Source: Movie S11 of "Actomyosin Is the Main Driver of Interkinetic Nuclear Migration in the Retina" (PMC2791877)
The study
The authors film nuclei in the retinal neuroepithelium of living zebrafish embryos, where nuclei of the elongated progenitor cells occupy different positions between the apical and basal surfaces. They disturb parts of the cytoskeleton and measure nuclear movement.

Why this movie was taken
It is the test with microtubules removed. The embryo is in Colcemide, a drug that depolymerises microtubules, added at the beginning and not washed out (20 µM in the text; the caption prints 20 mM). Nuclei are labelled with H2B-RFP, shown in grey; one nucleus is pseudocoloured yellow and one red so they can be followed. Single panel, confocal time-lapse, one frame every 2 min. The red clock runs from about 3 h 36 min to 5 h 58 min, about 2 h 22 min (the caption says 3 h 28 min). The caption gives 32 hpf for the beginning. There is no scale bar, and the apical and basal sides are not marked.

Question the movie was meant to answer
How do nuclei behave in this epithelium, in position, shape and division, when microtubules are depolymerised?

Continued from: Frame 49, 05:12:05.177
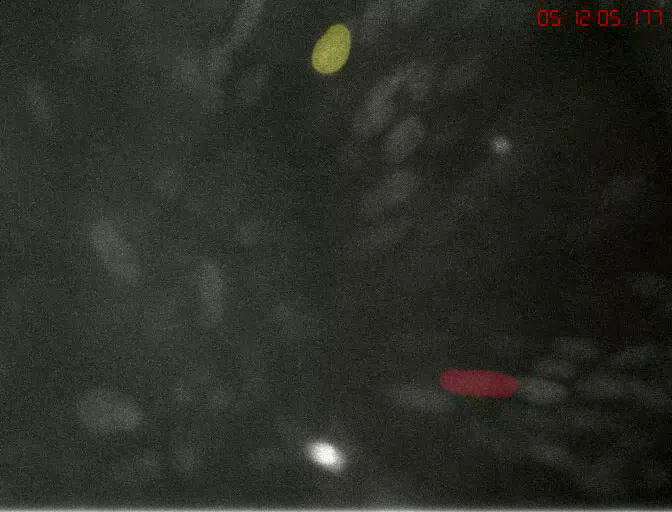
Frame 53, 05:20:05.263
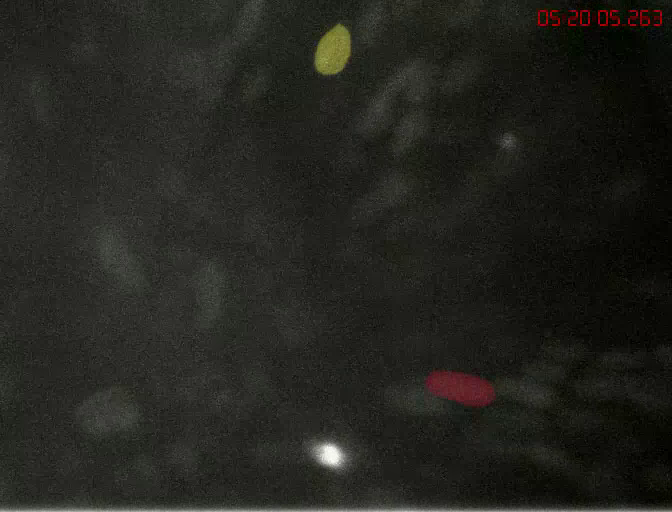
The red progenitor nucleus continues its slow inward shift in Colcemide, so its movement toward the suspected basal side now spans about 16 minutes. It first shortens as its inner end draws back slightly. Both ends then advance, fastest between 05:16 and 05:18, before almost stopping; net progress is about a quarter of its length. The nucleus ahead barely moves as the red one slides further over it, again arguing against the red nucleus pushing it along. The outer neighbour, however, follows by a similar distance, so much of this step is probably local shared movement. Crowding from behind could drive both; actomyosin squeezing remains possible but is not shown. The red nucleus also tilts at the end without a further run.

The yellow nucleus changes outline and tilt but ends where it began, so its outward shift has not continued. Neither tracked nucleus condenses, and the compact bright bodies remain single. The fading of neighbouring nuclei probably reflects focus and field-wide dimming.

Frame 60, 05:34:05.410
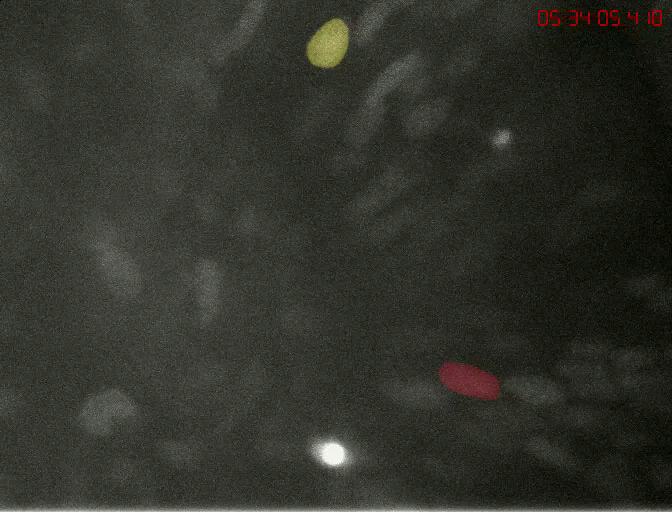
The red progenitor nucleus stops its slow inward shift and gives some of it back, so the roughly 16-minute advance has not become a longer run in Colcemide. It hovers until about 05:28, then its inner end withdraws. By 05:34 the nucleus is about a tenth shorter and centred about an eighth of its length farther outward. Its outer neighbour moves outward by a similar amount while the nucleus ahead stays put, so local shared movement probably explains much of this. A squeeze that has relaxed, crowding or tracing could explain the shortening.

The yellow nucleus broadens and shifts slightly, mostly by 05:24, but the compact body on that side moves similarly, leaving little independent migration.

Nearer the yellow nucleus, an oval nucleus now lies farther outward than the slender one seen before. It may have moved and rounded, or another nucleus may have entered focus.

Neither tracked nucleus condenses. The compact bodies remain single after almost two hours, compatible with dead or arrested chromatin.

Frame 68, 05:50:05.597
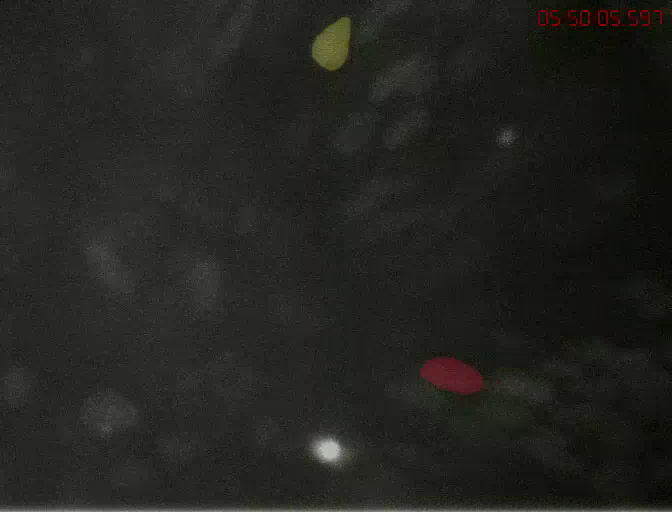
The red progenitor nucleus resumes its inward creep in Colcemide, so the stall I described was a pause in a slow, back-and-forth drift toward the suspected basal side. Its inner end advances first, by 05:40, while its outer end stays nearly fixed. It then slips back slightly, moves inward as a whole between 05:44 and 05:48, and finally draws in its outer end. Net gain is about a quarter of its length; its outer neighbour shifts inward roughly two-thirds as far, almost all after 05:40, so the early extension is the nucleus's own and the later travel is largely shared. Actomyosin squeezing or crowding could produce this, but dimming makes the last outline less certain.

Near the yellow nucleus, an oval nucleus slips inward by roughly a third of its length between 05:36 and 05:40 and narrows, then nearly stays. The long bent nucleus beside it resolves into two, so it was probably an overlap.

The yellow nucleus tapers outward intermittently without travelling. Neither tracked nucleus condenses, and the compact bodies remain single.

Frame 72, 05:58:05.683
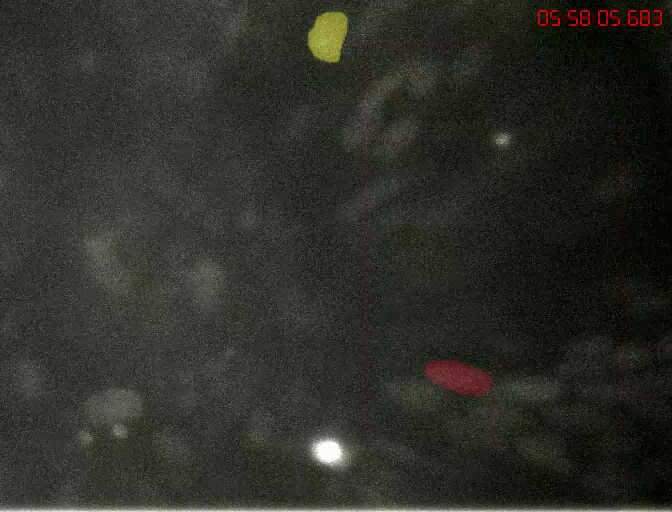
Over the last eight minutes the progenitor nuclei still only wobble. The red one briefly lengthens and thins at 05:54, recovers, and ends about a tenth of its length farther outward; its outer neighbour moves outward by a similar amount, so this pause in the inward creep is largely shared by the column. The yellow one loses its taper by 05:52 and rounds up, then extends its outer end in the last two minutes, with little net travel. The bent nucleus I split into two looks continuous again, so that separation is uncertain.

Among the large inner nuclei, probably outside the retina, a small round chromatin body appears at the edge of a broad, smooth nucleus by 05:52, and a second is clear beside it by 05:54; both persist to the end. They could be micronuclei left by mitotic slippage without a spindle, apoptotic fragments, or objects entering focus; no preceding mitosis is visible.

Across the movie, tracked nuclei keep deforming and creeping in Colcemide without a complete apicobasal run, and no anaphase is seen. Actomyosin could supply the force, but only a direct test could show it. The smooth compact bodies remain single.

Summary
Retinal progenitors are narrow cells that hold their nuclei at different depths and normally bring them to the apical surface to divide. Colcemide should remove the tracks for microtubule motors and the mitotic spindle, leaving actomyosin and crowding as possible sources of movement. From 03:36 to 05:58, nuclei keep deforming and creeping, but no progenitor nucleus followed here makes a rapid directed run. The red nucleus alternates advances and retreats, mainly progressing at 05:04–05:20 and 05:36–05:48. It finishes slightly more than one nuclear length toward the suspected basal side. Most of this is shared within its column: from 04:08, when its outer neighbour can be followed well, both move inward by about the same four-fifths of a length, and the nucleus ahead by less than half as much, while a compact body nearby hardly shifts in that direction. The yellow nucleus finishes shorter, rounder and roughly two-thirds of a length outward, of which a third to a half is drift; its brief elongation at 04:20–04:22 is probably a tracing effect. A teardrop neighbour draws out a longer outer tail from 04:28. The fastest mover is an inner nucleus, probably not retinal, that travels about its own length at 04:02–04:06 and then shuttles until about 04:20. A condensed cell, also probably outside the retina, appears at 04:32, rearranges its chromatin without dividing, and is last seen at 05:04.

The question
Partly answered. Comparing 03:36 with 05:58 shows that nuclei can still change position in Colcemide, slowly and in opposite directions for the two tracked nuclei, though column movement and drift account for much of it. The frames at 04:28, 04:38 and 05:58 show that shape stays changeable, including tailed and rounded forms. No anaphase is visible. The condensed cell at 04:32 and 04:58 fits mitosis blocked without a spindle, but it is probably not retinal, and neither tracked progenitor enters mitosis, so progenitor division is hardly tested. Companion movies help. In the untreated one (S1) a nucleus runs about one and a half lengths to the outer rim in about 24 minutes and divides; in another Colcemide embryo (S12) a nucleus covers a similar distance outward in about 36 minutes and rounds up at the rim, so a directed apical run does not require normal microtubules. They also place the apical surface outside and the basal side toward the centre of the fan. In the EB3 movie with the drug (S10) moving comets are lost by about three hours; if the clock here counts from drug addition, few dynamic microtubules should remain, but this movie does not show it. It permits an actomyosin motor but does not demonstrate one.

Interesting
First, the condensed cell's chromatin travels more than its own diameter (04:32–04:38), then alternates between ring and crescent until 05:04. An arrested chromosome mass may be turning in flowing cytoplasm; early apoptosis is possible. Confidence is moderate for failed division, low for the cause. Membrane, phospho-histone H3 and caspase reporters, imaged in three dimensions, would separate these.

Second, the red nucleus sometimes extends its inner end before its outer end follows (05:34–05:48), while the teardrop neighbour narrows at its outer end (04:28–04:38). Local cortical squeezing could do both, and so could crowding in a column whose nuclei move inward together. Confidence is low because of hand tracing and tilt. Imaging myosin and membrane together, then inhibiting myosin or ablating cortex behind a nucleus, would test it.

Third, two small round chromatin bodies sit beside a broad nucleus from 05:54. They could be micronuclei after mitotic slippage, or apoptotic fragments. Confidence is low, since no preceding mitosis is seen. Lamin and membrane labels with longer tracking would help.

